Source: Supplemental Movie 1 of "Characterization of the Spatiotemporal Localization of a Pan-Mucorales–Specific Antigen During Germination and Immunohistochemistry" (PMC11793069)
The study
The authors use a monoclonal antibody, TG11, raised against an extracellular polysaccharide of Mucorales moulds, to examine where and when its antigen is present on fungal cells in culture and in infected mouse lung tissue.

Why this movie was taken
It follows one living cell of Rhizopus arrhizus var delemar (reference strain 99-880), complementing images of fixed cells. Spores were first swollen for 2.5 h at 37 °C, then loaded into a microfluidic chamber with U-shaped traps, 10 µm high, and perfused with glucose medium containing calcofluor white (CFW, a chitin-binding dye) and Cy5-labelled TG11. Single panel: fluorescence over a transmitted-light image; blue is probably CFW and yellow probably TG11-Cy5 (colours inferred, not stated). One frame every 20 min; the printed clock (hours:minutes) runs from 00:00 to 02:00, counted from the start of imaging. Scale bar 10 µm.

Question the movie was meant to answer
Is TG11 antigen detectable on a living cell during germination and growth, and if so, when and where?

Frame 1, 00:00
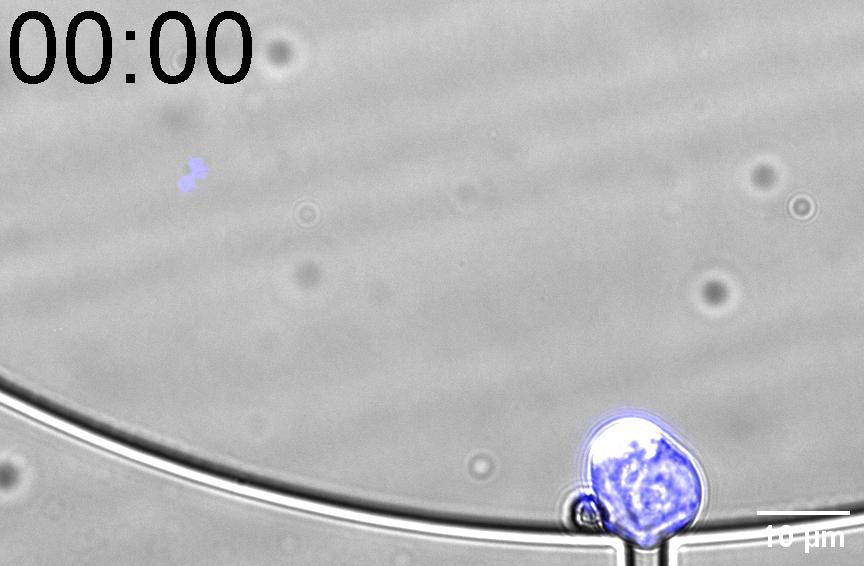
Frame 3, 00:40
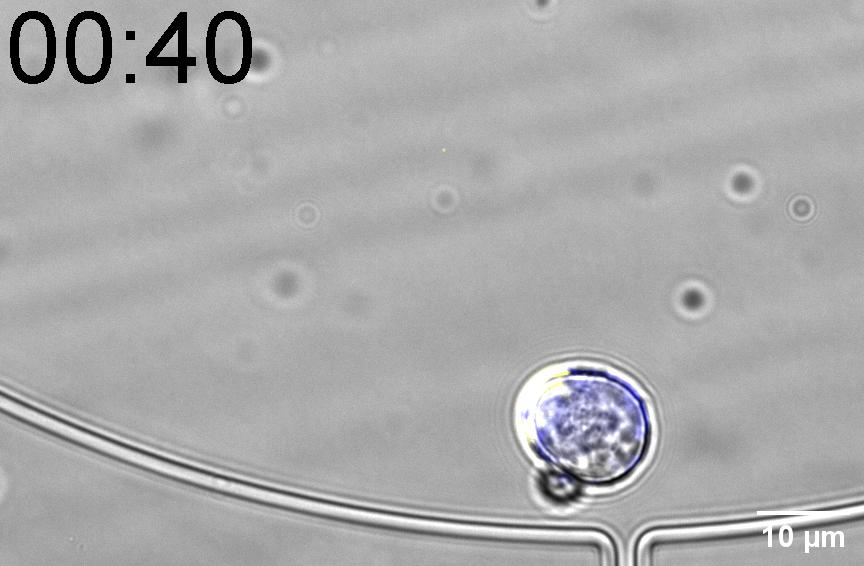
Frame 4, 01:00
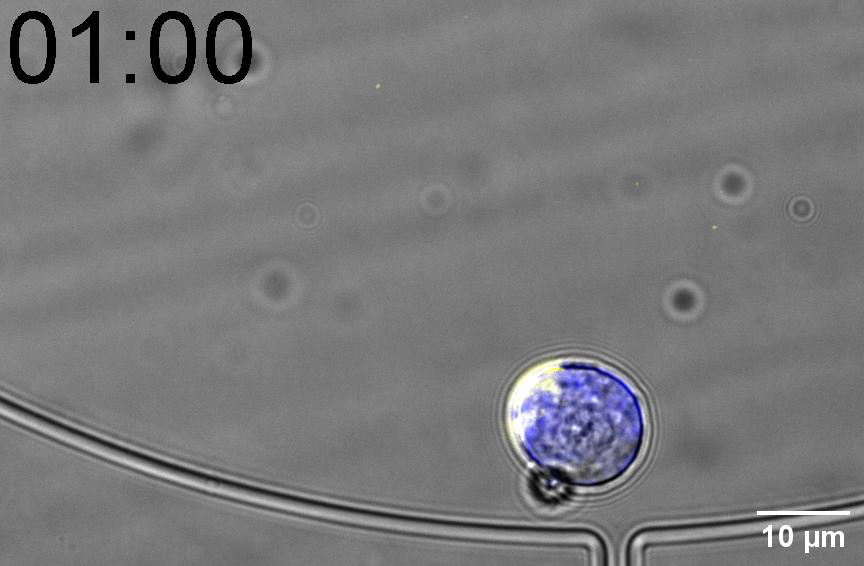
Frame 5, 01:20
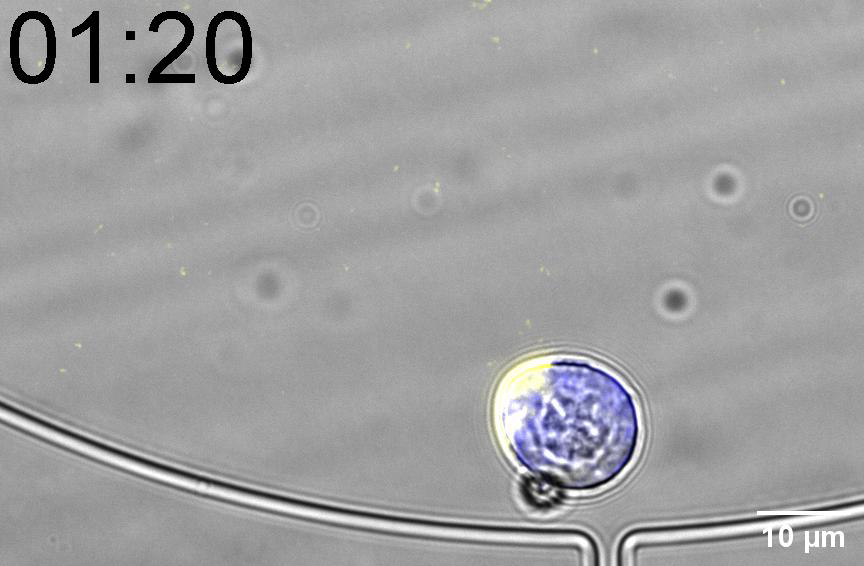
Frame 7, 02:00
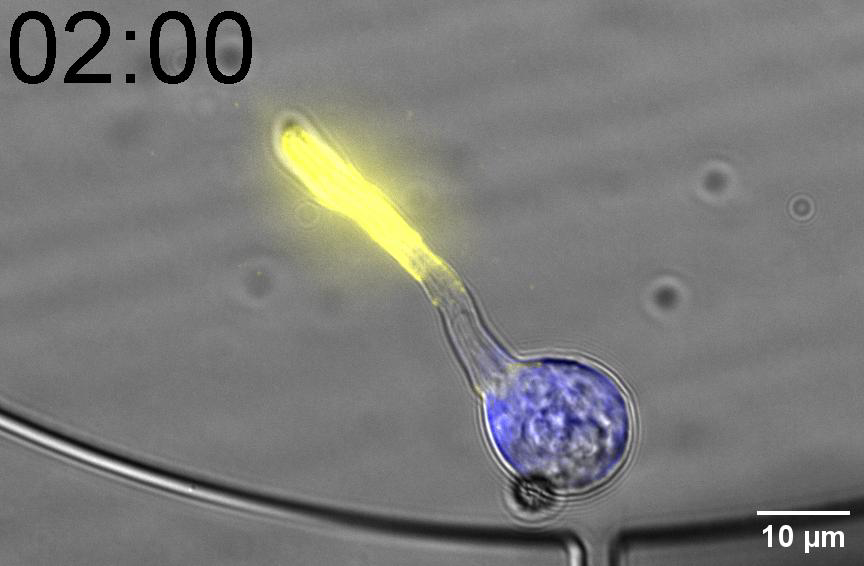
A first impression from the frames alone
The germination site appears to be marked on the spore surface at least 80 min before a tube is seen. Frames: the bright cap at 00:00, the TG11 crescent at 00:40-01:20 and the tube base at 02:00 lie at a similar angle from the small attached body, although the cell turned by about 30-40° on leaving the outlet (notes). That rotation acts as an accidental control, tying the mark to the cell rather than to the illumination or trap. Inference: a stable polarity or wall domain is established while the spore is still swelling, and antigen exposure reads it out before shape does. The cap is saturated at 00:00, so its composition then is unknown.

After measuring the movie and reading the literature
Stained cap marks where the tube emerges
In the one mould spore filmed, a patch stained by the antibody sat on one side for at least 80 minutes, turned with the cell, and the germ tube then came out within it, as the paper's own drawing already shows.

What cannot be settled comes first. There is one cell and one tube, so whether such a cap predicts the tube site is untested, and no polarity marker was imaged. A test for a bulge on the cap side failed: the opposite side shows as much excess. The cell is merely elongated roughly along the cap-tube axis.

What is seen is solid. When this Rhizopus spore first appears, wedged in the trap outlet, one end is brightly stained. The overlay is clipped there, but the paper's separate Cy5 strip shows TG11 in a polar arc from 00:00 until the tube appears.

The cap belongs to the cell. Between 00:20 and 00:40 the cell slipped free and a small attached body turned by about 41 degrees around it; the cap turned by about 36. The angle between them held at 88-95 degrees over six frames and survived changes of centre, threshold and annulus. Illumination or the trap would not do that. No tube is present at 01:20; one is there at 01:40, and its base lies within the cap in 97.5% of the repeated measurements. The lead is 80-100 minutes.

The turn is a weaker control than the first reader thought. It ties cap to cell. It says little about cap and tube, because the cap is about 73 degrees wide and the tube's final angle also lies inside the cap as it stood before the turn. A random base would fall wholly inside such a cap about 13% of the time (inference).

So the interpretation is partly supported: in 1 of 1 cell a lasting wall cap contained the later tube site. That antigen reveals the pole before shape does is not shown. Shape could not be tested while the cell was squeezed, and capped fixed cells at 3-4 hours look pointed.

The cap was not carried out on the tube. At 01:40 it sits on both shoulders, with the distal tube close to background. The text, by contrast, says the antigen is first detectable at the emerging tip. Fixed germlings, however, are labelled along the tube, so this pattern may not be general.

The main finding is already in the source: Figure 1B draws a patch on the spore from 0:00 and a tube emerging from it, and the Results name the site of polarisation in fixed cells. Marks at the tube site before outgrowth are also known, as septin caps in Neurospora. Only the lead time and the turn, each from one cell, are added.

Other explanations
1. Illumination or trap artefact. Against: cap turned with the cell and has its own Cy5 signal. About 0.03.
2. Overlay clipping or lensing makes the white cap. For: clipping. Against: Cy5 strip, separate yellow at 00:40-01:40. It exaggerates extent; as full cause about 0.05.
3. The cap is the first stage of outgrowth, so 'before shape' is only a definition. For: pointed capped fixed cells; elongation along the axis. Against: no bulge specific to the cap side once the opposite side is tested. About 0.5; compatible with the main explanation.
4. The outlet set the pole: at 00:00 the cap faces roughly away from it, so squeezing or flow may have oriented it. Not excluded. Fixed cells have caps without a trap. About 0.1.
5. Chance. A 25-deg base falls wholly inside a 73-deg arc about 13% of the time, its middle about 20% (inference). One cell cannot exclude it. The turn of about 40 deg does not help, being smaller than the cap.

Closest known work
PMC11793069 (source, opened): same cell, same cap drawn and shown in Cy5. Left as new: only the measured lead of 80-100 min and the turn of cap with cell, both n = 1.
PMC3653863 (Neurospora septins, passages opened): septin caps and bands 'marked the site of germ tube emergence prior to outgrowth'. Same: a mark at the future site. Differs: intracellular proteins, another phylum, and they persist at the extending tip.
PMC12239770 (Mucorales wall labelling, passages opened): beta-1,3-glucan at the spore head-germ tube junction in Mucor and Lichtheimia, on the spore head in Rhizopus. Differs: fixed, after emergence, another epitope.
PMC6158513 (R. delemar 99-880 germination, passages opened): swelling described as isotropic, then germ tubes; no pole mark in the passages read.

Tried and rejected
Cap-side bulge: withdrawn, because the opposite side shows an equal or larger excess when fitted the same way. Frames 1-2 cannot be tested for shape because the outlet squeezes the cell. Yellow-only and clipped-white centroids: biased by saturation, used only as a check; they disagree by about 15 deg with the arc. Frame-7 outline fit (rms 8.5 px) and frame-7 cap arc (peak 1.09 against base 0.82) not used. Scale-bar detection failed, so lengths stay in pixels. Tube-base edges were read by eye, not segmented. Searches of open titles and abstracts for a wall-antigen patch before emergence in Mucorales returned only the source.

